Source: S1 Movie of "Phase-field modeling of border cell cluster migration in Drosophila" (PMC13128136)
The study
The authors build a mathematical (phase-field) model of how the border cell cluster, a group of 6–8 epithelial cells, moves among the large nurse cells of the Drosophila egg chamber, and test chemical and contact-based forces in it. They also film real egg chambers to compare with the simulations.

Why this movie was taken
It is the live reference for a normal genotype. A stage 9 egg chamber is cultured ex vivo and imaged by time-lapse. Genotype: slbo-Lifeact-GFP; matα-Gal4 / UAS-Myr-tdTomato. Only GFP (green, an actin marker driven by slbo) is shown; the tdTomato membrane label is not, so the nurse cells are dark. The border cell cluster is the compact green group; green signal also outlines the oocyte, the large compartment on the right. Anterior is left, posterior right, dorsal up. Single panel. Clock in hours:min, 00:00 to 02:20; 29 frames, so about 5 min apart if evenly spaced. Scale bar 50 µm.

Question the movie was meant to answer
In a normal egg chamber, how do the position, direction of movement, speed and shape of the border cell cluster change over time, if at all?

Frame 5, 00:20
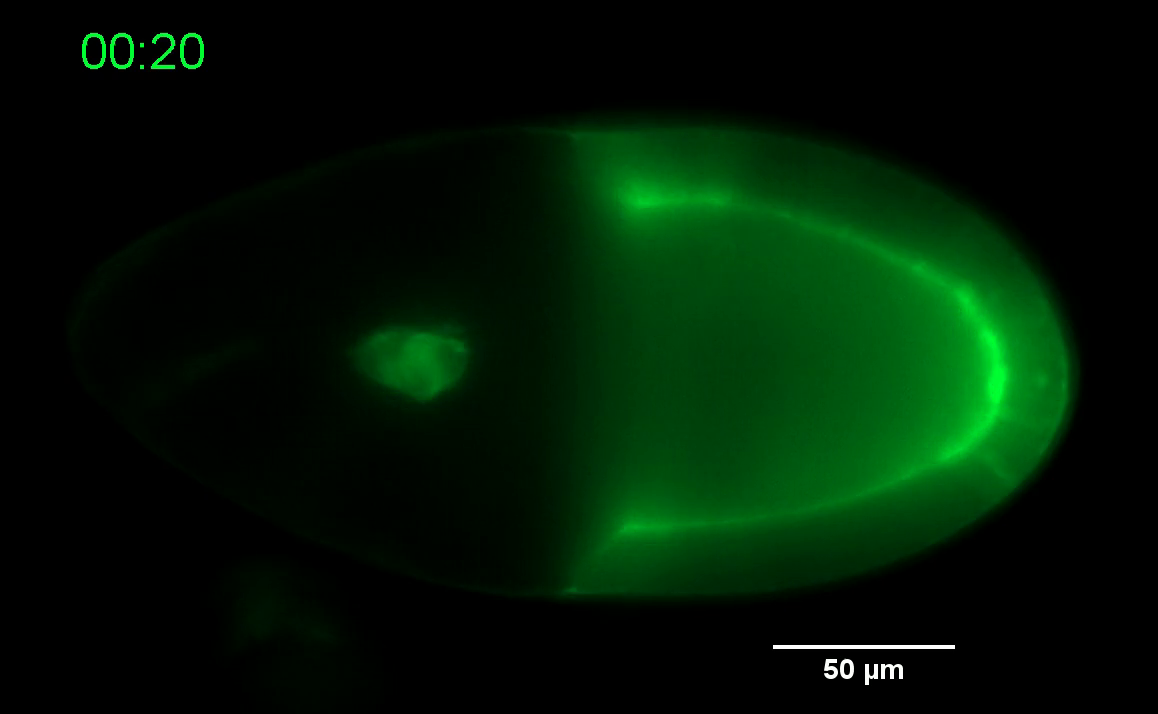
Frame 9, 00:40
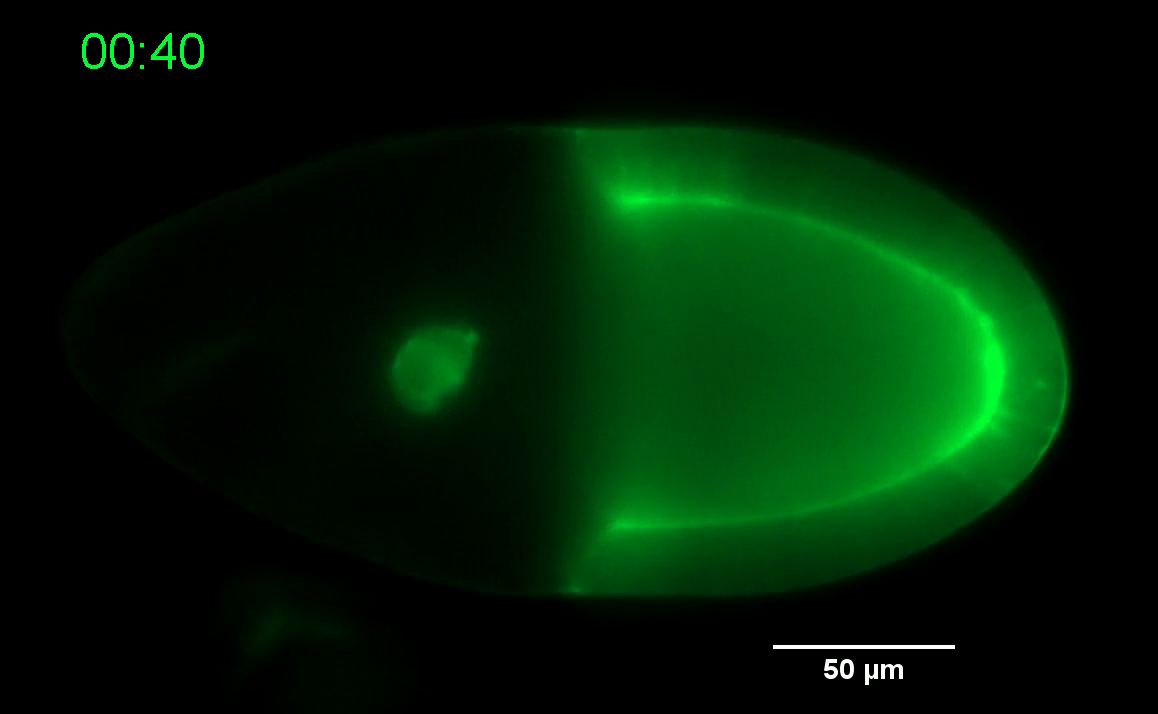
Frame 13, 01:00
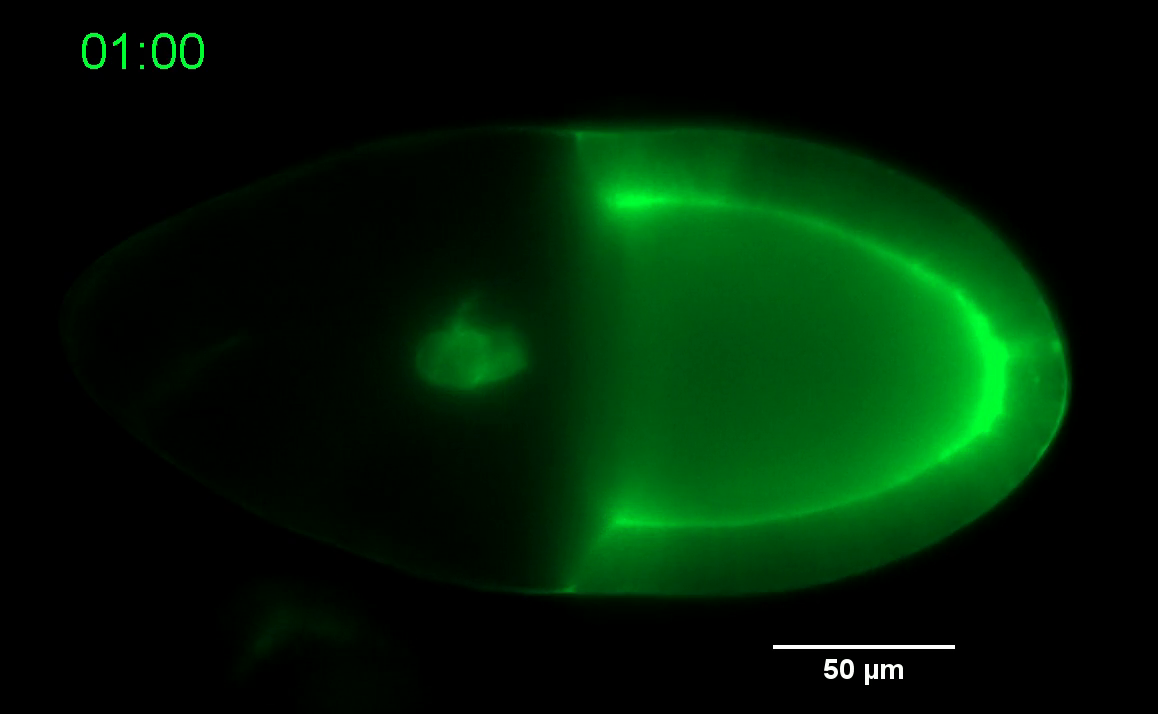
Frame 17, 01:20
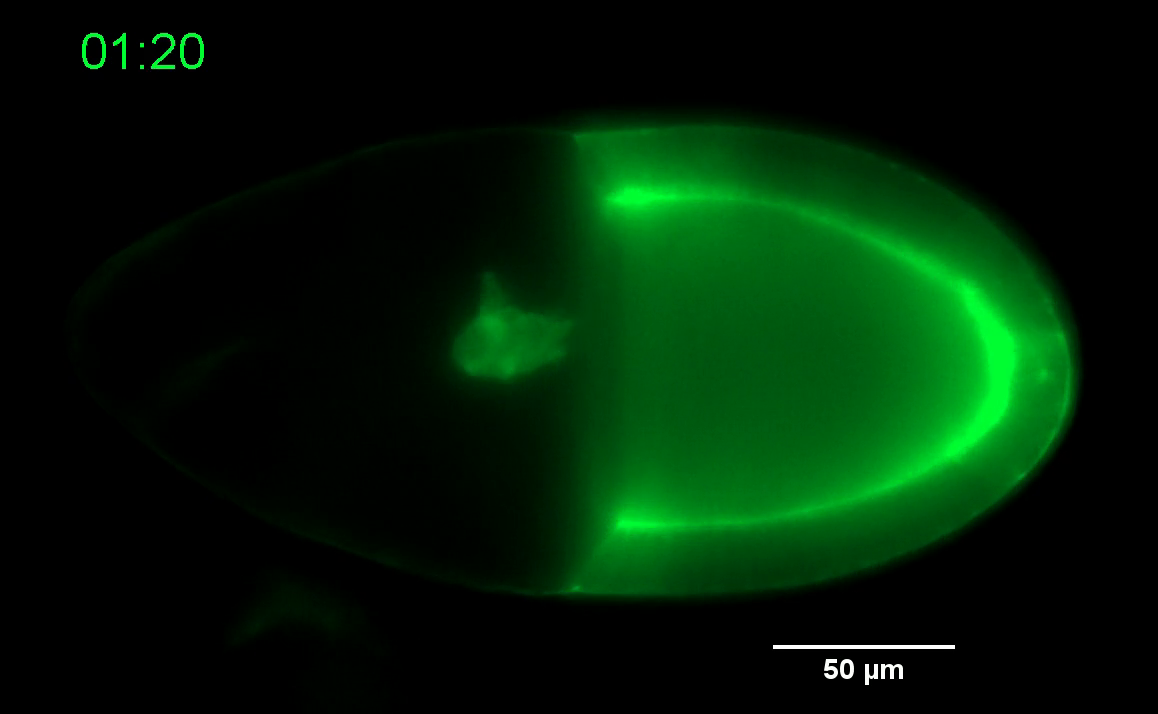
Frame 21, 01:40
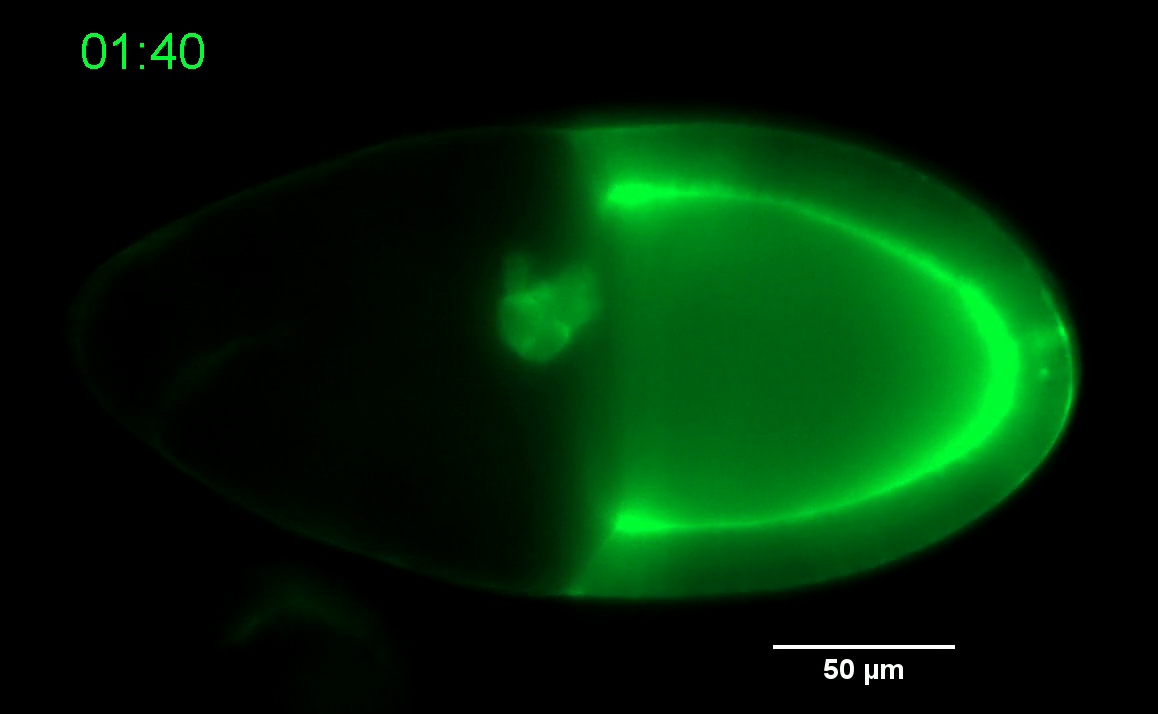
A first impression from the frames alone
A side protrusion persists about 40 min while the cluster moves past it. Seen: a dorsal corner at 00:45 becomes a thin Lifeact-positive process by 00:55. By the notes' measurements its tip moves only about 3 µm posteriorly from 01:00 to 01:20, while its base rides forward 8–10 µm with the cluster. It later broadens and is carried along. Established: side protrusions are usually short-lived compared with the front one. Inference: one border cell may hold a nurse cell cleft dorsally and act as a pivot or early dorsal sensor before the turn becomes clear after 01:20. A stretched old attachment or repeated extension into the same cleft would look alike.

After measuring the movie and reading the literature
Long side arm on a moving cell cluster
In one film of a normal egg chamber, the migrating border cell cluster pushed out a thin arm about 12 micrometres long on its upper side, whose tip advanced only about 3 micrometres toward the egg while the cluster advanced 10; whether the arm gripped a gap between the nurse cells, or affected the later turn, cannot be told.

The tests that would decide the interpretation could not be run: nurse cells are dark in this film, there is no second live movie, and nothing was cut or inhibited. What follows is one process on one cluster.

Border cells squeeze between nurse cells toward the oocyte, normally led by a large forward protrusion. Here a second, dorsal process is real. A dorsal corner at 00:45-00:50 becomes a thin Lifeact-positive process by 00:55 and is detected in all nine frames to 01:35. From 01:00 to 01:20 its tip moves 3.3 µm toward the oocyte (3.0-5.8 across 45 detector settings) while the cluster body moves 10.0 µm. It goes from leaning forward to upright, then widens and travels with the cluster. Two frames (01:05, 01:10) are out of focus and the base jumps at the refocus, so the tip is better supported than the base.

Some measurements speak against a firm grip. The tip is slow only along one axis: it moves about 6 µm dorsally in the same 20 min. The front and rear edges of the same cluster also stall, for 10 min each, although neither is as slow over any 20 min window. The plainest reading is growth into a gap between dorsal nurse cells that the cluster passes. Protrusions between nurse cells are known (PMC5382290); the gap here is inferred.

A role in the dorsal turn is unsupported. The body already drifts dorsally at 00:45, before the thin process; its dorsal speed about doubles after 01:15, but from then the process moves with the cluster and is no hinge.

The source paper uses this movie for the dorsal turn. Fig 9B, enlarged, shows a small dorsal corner, unremarked. Fig 1 shows membranes only at other times, and S1 Text Fig F averages position over 13 movies without shape. The simulations treat the cluster as one object.

The mildly unexpected feature is size: about 12 µm, sideways. In published controls, protrusions above 9 µm were restricted to leader cells and pointed along migration (PMC6718686); the measures differ and n is one. What is left as new is a measured tip lag in a single case, so I rate it a new case of a known kind, of low to moderate interest. The cheap next step is to overlay the tdTomato channel on these frames, if kept, and to score side protrusions in the 13 movies.

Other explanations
1. Pivot that steers the dorsal turn: about 5%. FOR: the process precedes the faster dorsal phase (about 0.4 µm/min, f16-22) by about 20 min. AGAINST: slower dorsal drift (about 0.17 µm/min) begins at f9-10, with the corner and before the thin process; the tip is not fixed; after f17 it moves with the body. 
2. Early dorsal sensing through EGFR/Gurken: about 15%, untested. FOR: it points dorsally, as do the protrusions at f26-28. AGAINST: no receptor readout; one cluster. 
3. Passive wedge or stretched trailing attachment: about 15%. FOR: the simulated cluster, with no protrusion machinery, shows corners in junctions; other edges stall briefly. AGAINST: the process grows outward over f12-16, and no simulated frame viewed shows a thin process. 
4. Different cells or focal planes taken for one process: about 10%. FOR: single projection, 10 min out of focus, base jump at f16. AGAINST: tip continuous across f15-16 (median x 485 to 486 px, y 278 to 272).

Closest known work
NEAREST: PMC5382290 (opened by passages), 3D analysis of border cell clusters: external protrusions along the outward normal, often touching two or more nurse cells and squeezing between them. Same kind of structure. Not found in the passages read: a side tip that lags while the cluster passes. PMC6718686 (opened by passages): controls have one large forward protrusion and small side ones about a third as long; long ones (>9 µm) are restricted to leader cells and point along migration; long, static protrusions in several directions appear when Msn is depleted. Different here: a wild-type side process of about 12 µm, by a different length measure, n = 1. PMC9556596, PMC8547955, PMC8129793 (opened by keyword): no matching side-protrusion lifetime. PMC3101095 and PMC4118667: numbers guessed from memory, not in the collection. Prasad and Montell 2007: not opened, known only through the source paper. LEFT AS NEW: only the measured tip lag and persistence of one side process in one normal cluster. That side protrusions are usually short-lived was not tested here.

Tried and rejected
Phase correlation for drift: pinned at zero or scattered; edge positions used instead. Opened-mask tip detection: merged the process into the body after f17; ridge filter used instead, then 45 settings. My first comparison, a rear corner still for frames 1-7, is withdrawn: the body itself moved only about 1 µm then; replaced by front and rear windows during migration. Focus artefact as the whole explanation: rejected, since the process is seen in sharp frames 12, 13 and 16-19. Saturation and repeated frames: rejected. Ten searches found no paper on a slow side protrusion before the dorsal turn, but key older papers are not in the collection.

